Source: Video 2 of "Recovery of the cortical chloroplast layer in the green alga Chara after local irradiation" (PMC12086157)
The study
The authors use strong local light to damage the layer of chloroplasts fixed at the periphery (cortex) of the long internodal cells, and follow what chloroplasts and the actin cytoskeleton do afterwards. Beneath the cortex the endoplasm streams in two opposite directions; the boundary between the streams is the neutral line.

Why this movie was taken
It belongs to the basic description of cortical and endoplasmic chloroplasts. It shows the neutral line of an internodal cell; no irradiation or inhibitor is mentioned for it. Single panel: red is chlorophyll autofluorescence, merged with the grey bright field image (confocal microscope). In the matching still figure, cortical chloroplasts lie in the lower area, and two giant endoplasmic chloroplasts lie above them, the left slightly cup-shaped with a polygonal outline, the right disc-shaped; normal-sized endoplasmic chloroplasts are also present. Sixteen frames, with a printed clock from 0 to 45 s (about 3 s apart if evenly spaced). Scale bar 20 µm.

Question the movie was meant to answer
How do endoplasmic chloroplasts, including giant ones, behave at the neutral line over tens of seconds, and does this differ from the cortical chloroplasts?

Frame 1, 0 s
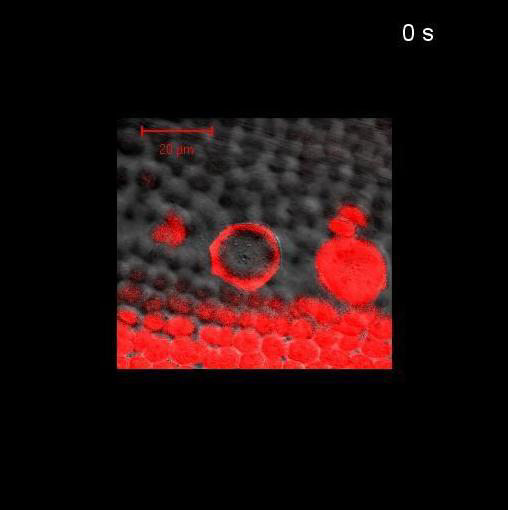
A Chara internodal cell keeps two chloroplast populations in one cytoplasm. Cortical chloroplasts are anchored in the stationary cortex; here, chlorophyll autofluorescence shows the in-focus files as closely packed, polygonal discs about 7-9 µm across. The files stop at a chloroplast-free stripe roughly 5 µm wide and resume beyond it, where this curved cell carries them out of the confocal plane and only bright field shows them. That stripe is the neutral line, which in Chara is free of chloroplasts and separates the two streams (PMC4493373). From other work, myosin-coated organelles move on actin bundles attached to the inner face of the files, and bundle polarity reverses across the line (PMC4590424), so organelles on it should feel opposing forces.

Two giant endoplasmic chloroplasts straddle the line, each about 20 µm wide and so reaching beneath files on both sides. The left one has a chlorophyll-rich rim around a signal-poor centre, as expected if the optical section cuts across a cup; the right one fills its outline like a disc. A small cluster sits near the cup, close to the line; two normal-sized chloroplasts touch or overlap the disc's far side, roughly 15 µm beyond the line.

Fine streaks slant one way over the far files and the opposite way over the near ones, probably granules caught by the line scan in antiparallel streams. The test is whether the free chloroplasts travel, turn or linger while the cortical ones hold still.

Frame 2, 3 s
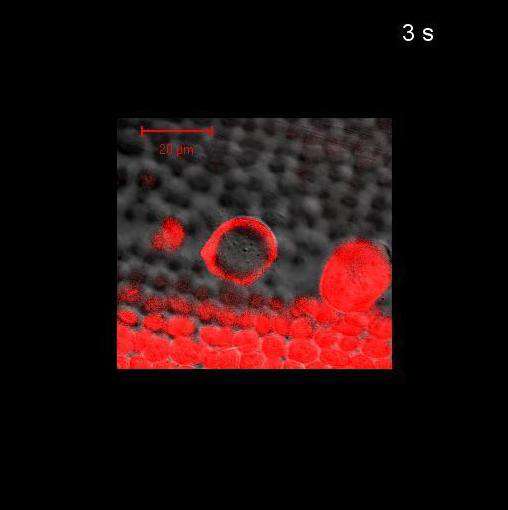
The free chloroplasts move while the cortex holds still, so the two populations already separate. The cup-shaped giant shifts about 2 µm, obliquely along the neutral line and toward its far side. The disc-shaped giant shifts about 2.5 µm the opposite way, mostly along the line, and its edge now overlaps the nearest cortical chloroplasts, which keep their positions and packing. Net speeds are only about 0.7-0.8 µm/s; streaming away from the neutral line in characean cells typically reaches tens of µm/s. Opposed drift this slow fits organelles caught between antiparallel streams, where myosin-driven drag probably nearly cancels, although local eddies would look similar.

The cup's angular corner and the disc's outline also change, suggesting turning or tilting, but one interval cannot separate this from deformation. The two small chloroplasts on the disc are gone. They lay well off the neutral line, so the far-side stream probably carried them away, though loss of focus is possible; either way their contact was not a lasting attachment. The small cluster beside the cup, which lies close to the line, moves only about 1 µm and changes outline, probably by reorienting.

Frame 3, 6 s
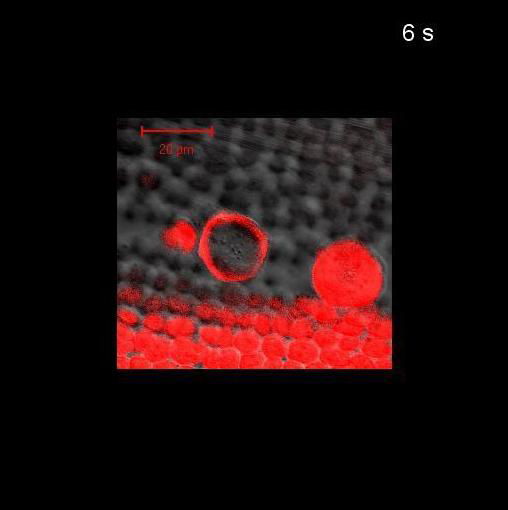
The free chloroplasts jostle along the neutral line, while the cortical files keep the same positions and packing. Both giants drift the same way along the line, about 2.5-3 µm each, so the gap between them does not change. The small pair beside the cup moves about 3 µm the opposite way, closing a gap of about 4 µm to less than 1 µm. Opposite travel by such close neighbours fits cytoplasm sheared between antiparallel streams, or a local eddy. The pair and the cup's centre both lie about 2 µm on the far side of the line, so position alone does not set direction; the cup is far wider than the pair and probably feels both streams. The giants' opposed drift in the last interval was therefore not a lasting assignment to separate streams. Speeds remain near 1 µm/s, so no tracked chloroplast has been captured by fast streaming.

The cup's pointed corner flattens and a blunter corner appears farther around its rim; the disc becomes rounder. Turning or tilting under uneven drag is probable, since larger bodies span more of the velocity gradient, but flexible envelopes being deformed could give the same outlines.

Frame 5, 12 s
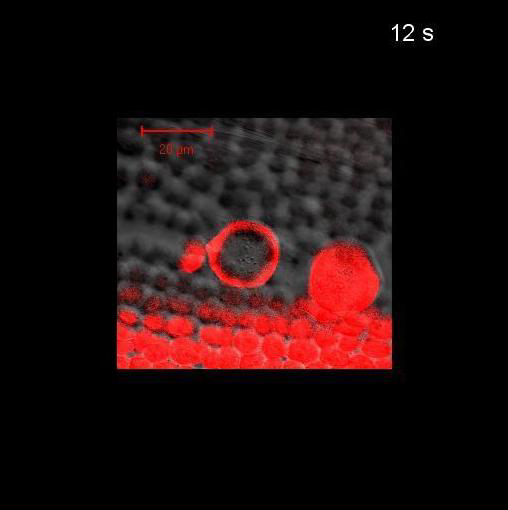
The small chloroplast pair crosses the neutral line while the giants keep jostling back and forth on it. The pair's centre passes from about 2 µm on the far side to about 3 µm on the near side, the side of the in-focus cortical files, so it should soon feel the other stream. On the way it closes its gap and touches the cup-shaped giant. The cup barely moves at first, then shifts about 3.5 µm in 3 s along the line, reversing its previous drift and travelling the same way as the pair. The pair was already heading that way, so contact may have helped to move the cup, but a shared flow explains it equally well. The disc-shaped giant goes about 2 µm one way and then 3 µm back, so the giants end 4-5 µm closer together. The opposed travel of cup and pair at 6 s was therefore transient too.

As the cup moves off, its rim draws into a sharp point at the pair, which now looks like two distinct bodies. Adhesion or a shared actin strand could be tugging a flexible envelope, though an existing corner may simply have rotated there. The disc dims along the edge away from the near files, probably because it tilts out of the optical section. The cortical chloroplasts remain anchored.

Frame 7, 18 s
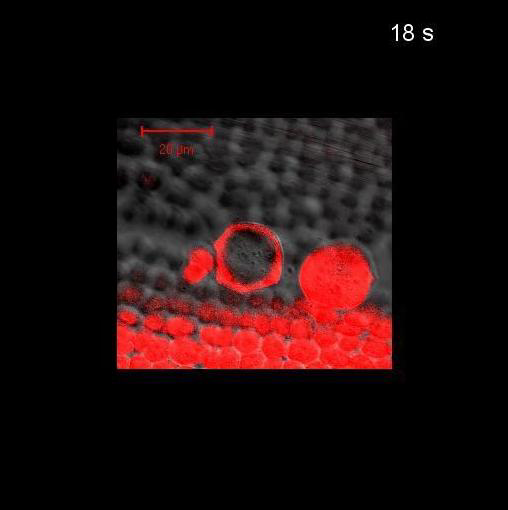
The giant chloroplasts converge in separate bursts while the cortical files stay anchored, so the neutral line moves its organelles unevenly even over a few seconds. The cup shifts about 1.5 µm along the line in the first 3 s and then nearly stalls. The disc barely moves at first, then travels about 2.5 µm toward it, roughly halving the gap to 4-5 µm. The small pair also waits, then moves about 3 µm after the cup and toward the cortex. This staggered timing fits local, fluctuating drag better than one steady shear.

The cup loses its sharp point by 15 s, gains corners facing the cortex and disc, and by 18 s has several blunt corners. Rigid turning in the focal plane alone would preserve their number and sharpness, so the envelope probably deforms or the cup tilts. The upper corner no longer points at the pair, which weakens my adhesive-tug idea. The pair again looks like one two-lobed body, so its earlier separation may have been a focus effect.

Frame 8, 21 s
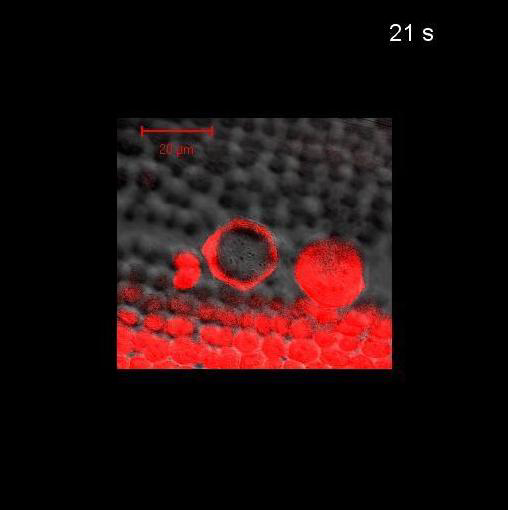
The small pair, now about 6 µm on the near side of the neutral line, reverses its direction, while both giants stay on the line and stop converging. The pair travels about 3.5 µm back along the line and deeper into the near side. It had gone the other way while on and just past the line, so it has probably come under the near-side stream. The giants happen to drift the same way along the line, a little over 2 µm each, but edge toward the far side, and remain 4-5 µm apart. One patch of flow could have moved all three, though their different drift across the line suggests otherwise. The pair outruns the cup and their gap widens slightly, so nothing binds them firmly. A broad, blurred shadow over the far files lies near the cup at 18 s and near the disc now; if it is one body, the far-side stream carried it opposite to the pair at over 10 µm/s. The cortical files remain fixed.

Turning accompanies this drift. The cup's corner facing the pair and its cortex-facing corner both shift roughly 15° counterclockwise, and the pair's long axis swings the same way. A small bump on the disc shifts clockwise instead. One uniform shear should spin them all alike, so local drag is more likely, though sampling every 3 s can hide larger turns and the bump could be deformation.

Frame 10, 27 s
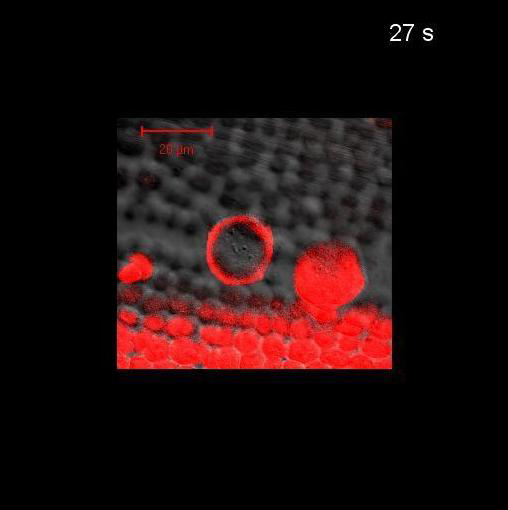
The small chloroplast pair now escapes the slow neutral-line cytoplasm, while both giants linger. The pair continues in the direction it took at 21 s and accelerates as it moves to 8-9 µm on the near side of the line: about 4 µm in the first 3 s, then nearly 10 µm in the next 3 s. At over 3 µm/s it is the fastest tracked movement so far, though still well below typical streaming. It has probably drifted into the edge of the near-side stream, where opposing drag no longer cancels. Its long axis swings from across the line to along it, then obliquely, as an elongated body tumbling in uneven shear might.

The cup shifts less than 1 µm toward the disc, then about 1 µm back, edging toward the far side, and the disc shows almost no net travel along the line. The shared drift at 21 s was therefore brief. Both giants are much wider than the chloroplast-free stripe and stay centred within 2 µm of it, so they probably straddle both flows; position could matter as much as size, since the pair also moved slowly until it left the line.

The cup loses its pointed corner and becomes rounder as the pair leaves, while the disc gains a blunt corner on the side away from the cup. Tilting or envelope deformation remains possible. The cortical files stay anchored.

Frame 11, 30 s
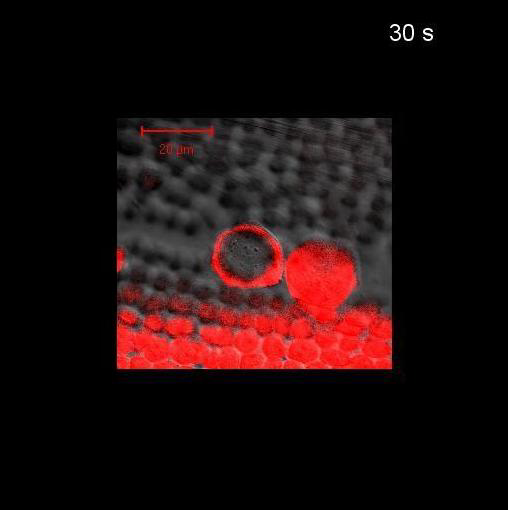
The two giant chloroplasts now meet at the neutral line, each contributing to the approach. The cup travels about 3 µm along the line and about 1.5 µm toward the near-side cortex, while the disc moves more than 2 µm the opposite way, so a gap of roughly 6 µm shrinks to under 1 µm. The small pair keeps its heading and has almost left the field, its trailing edge moving at nearly 3 µm/s, probably still carried by the near-side stream's edge. At 27 s the cup's centre lay nearly 2 µm on the far side of the line, while the disc's lay about 1 µm and the pair's about 9 µm on the near side, so their opposite travel fits antiparallel shear, though earlier reversals show that this arrangement is unstable.

The cup loses its round outline: it widens along the line, flattens toward the cortex and gains a thick-rimmed corner beside the disc. Squeezing by the disc should have shortened it along the line, so uneven drag stretching a flexible envelope, or tilting, is more likely. The cortical files remain anchored.

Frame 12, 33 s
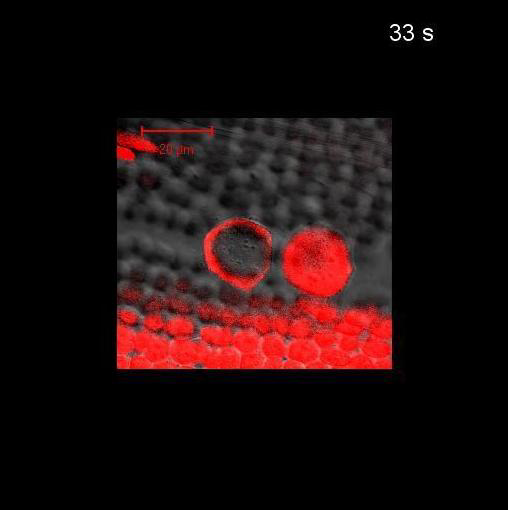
The two giant chloroplasts separate again, so their meeting at 30 s created no lasting bond. The cup reverses and travels about 3 µm back along the line. The disc does not reverse: it keeps its heading and follows by nearly 2 µm, but also shifts more than 3.5 µm across the neutral line, from just on the near side to nearly 3 µm on the far side, and the gap reopens to 2-3 µm. The disc may have been drawn into the far-side flow, or one of its edges released from the near side. The cortical chloroplasts it had overlapped reappear in place, so a passing giant does not dislodge anchored neighbours.

The cup's thick-rimmed corner moves from the disc side to face the cortex, roughly 40° clockwise, and the thickened rim shifts with it. That favours real turning, although a sharper tip and a flatter disc-facing side suggest some reshaping as well. The disc's edge away from the near files regains chlorophyll signal, probably because it tilts back into the optical section.

Two elongated free chloroplasts appear about 25 µm beyond the line over the far-side files, absent 3 s earlier. They are probably carried by the far-side stream, with their length perhaps exaggerated by movement during scanning, though arrival from another focal plane is possible.

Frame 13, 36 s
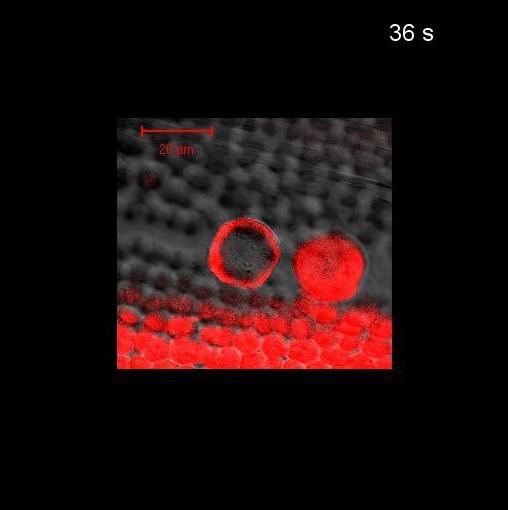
The disc-shaped giant, now on the far side of the neutral line, reverses and makes the larger move, while the cup makes a small one the same way. The disc goes nearly 4 µm along the line and about 1 µm back toward it; the cup reverses again and moves about 1.5 µm toward the disc. Their gap therefore widens to about 4 µm instead of closing. The disc crossed the line at 33 s and now travels opposite to its earlier heading on the near side, as antiparallel streams would predict: bodies displaced to either side are pushed different ways. The match is loose, because both giants span the line and the disc has also moved both ways from the far side (3 and 6 s), so local fluctuations in drag probably contribute.

The cup loses its sharp cortex-facing corner and becomes rounder with blunt corners, while the disc gains flatter sides and a dim edge away from the near files. Tilting plus relaxation of a flexible envelope is likely, since turning alone would keep the sharp corner.

The two elongated chloroplasts over the far files have gone within 3 s, supporting transport by a faster stream, though loss of focus remains possible. The cortical files stay anchored.

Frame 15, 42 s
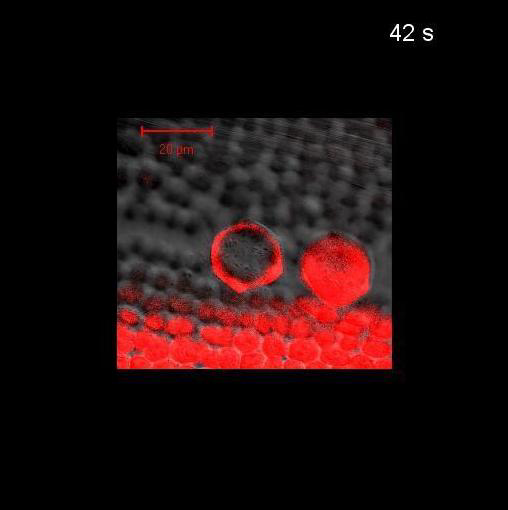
The giant chloroplasts nearly stall, yet keep changing outline, so at the neutral line reshaping or reorientation does not require net travel. Over 6 s the cup shifts only about 1 µm and the disc about 2 µm. Both continue the shared drift from 36 s with a slight move toward the cortex, and their gap widens to nearly 5 µm. At roughly 0.2-0.4 µm/s, drag from the opposing streams probably almost cancels here.

At 39 s the cup's corners face inward and away from the disc, and its cortex side is rounded. By 42 s it has a sharp cortex-facing point and a thick-rimmed corner on the disc side. The disc gains a similar pair of corners, so both giants may feel similar local shear or a pull from the cortical side. The cup's lost point reappearing within 6 s suggests reversible deformation or tilting, though fast turning remains possible. The disc dims further inward, again favouring tilt. Its point overlaps cortical chloroplasts, which stay anchored.

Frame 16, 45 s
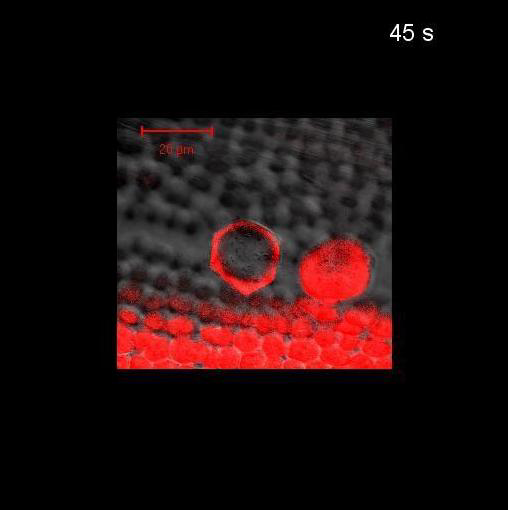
The two giant chloroplasts stay nearly stalled at the neutral line, but now reshape differently. The disc loses its cortex-facing point and shortens from about 21 to 19 µm across the line, while its centre hardly moves. The cup shifts less than 1 µm away from the disc but becomes more hexagonal and keeps a sharp cortex-facing point. The shared shear or cortical pull I suggested at 42 s is therefore weakened; each giant more likely feels its own local drag.

The cup's cortex-facing point shifts counterclockwise while its disc-side corner moves clockwise, so the two approach each other. Rigid turning in the focal plane cannot do that, leaving envelope deformation or tilting.

Cortical chloroplasts beneath the disc are unmoved. Across 45 s the anchored files hold their packing, the small pair escapes, and the giants wander back and forth, repeatedly reversing and changing outline. This fits fluctuating, nearly balanced drag between opposing streams, although the streams' forces are inferred here, not measured.

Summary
A *Chara* internodal cell anchors its cortical chloroplasts while its endoplasm streams in opposing directions, driven by myosin-coated organelles on subcortical actin bundles (PMC4493373). Here the neutral line is visible as a chloroplast-free stripe roughly 5 µm wide between stationary files, and both 20-µm giants straddle it throughout. They drift a few micrometres at a time, at no more than about 1.4 µm/s between frames, and often reverse. They nearly meet at 30 s and part by 33 s. At 45 s the cup lies almost where it began, while the disc, after ranging about 12 µm along the line, ends about 4 µm from its start. A small pair tells more: near the line it moves slowly one way, crosses between 6 and 12 s, reverses by 21 s about 6 µm on the near side, and has almost left by 30 s at about 3 µm/s. Two small chloroplasts about 15 µm on the far side vanish by 3 s. Fluctuating, nearly balanced drag from antiparallel streams probably explains this. Bright-field streaks slant oppositely on the two sides, which supports opposed flow, but stream speeds and actin were not measured.

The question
Partly answered. The difference between populations is clear: cortical chloroplasts keep their neighbours and positions from 0 to 45 s, even when the disc overlaps them (12, 27 s) and then uncovers them (33 s). The giants linger, approach, separate, turn or tilt, and change outline (0, 12, 27, 33, 45 s). Normal-sized chloroplasts linger too while near the line, as the pair does until 18 s, but are carried off once several micrometres away. Position therefore matters; large size may add to residence by spanning both streams, but two giants cannot establish that. In the companion movie of rotational streaming, a cluster on the neutral line turns almost in place while bodies beside it travel roughly 70-120 µm/s. Sampling every 3 s would miss such fast turning and brief reversals, so speeds and rotations here are minimum values.

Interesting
1. The cup's corners appear, vanish and shift around its rim, ending nearly hexagonal at 45 s, and rigid turning in the focal plane matches successive outlines only moderately. Uneven drag or tilting could reshape it; motile actin loops around it are another, speculative possibility. Confidence is low to moderate. Fast imaging with labelled actin, before and after latrunculin or cytochalasin, would test it.

2. The disc, nearly uniform at 0 s, later shows a dim patch, bordered by signal on its far-side edge at 33 s. It may be a shallow cup viewed at changing angles, making the two giants variants of one form. Confidence is moderate; rapid z-stacks would separate tilt from reshaping.

3. The small pair near the cup stays together through touching, crossing the line, tumbling and escape (0-27 s), although its lobes sometimes look separate. It could be an unfinished division, an adhesion, or two bodies sharing one flow. Confidence is low. FtsZ labelling, envelope imaging and longer tracking would distinguish these.

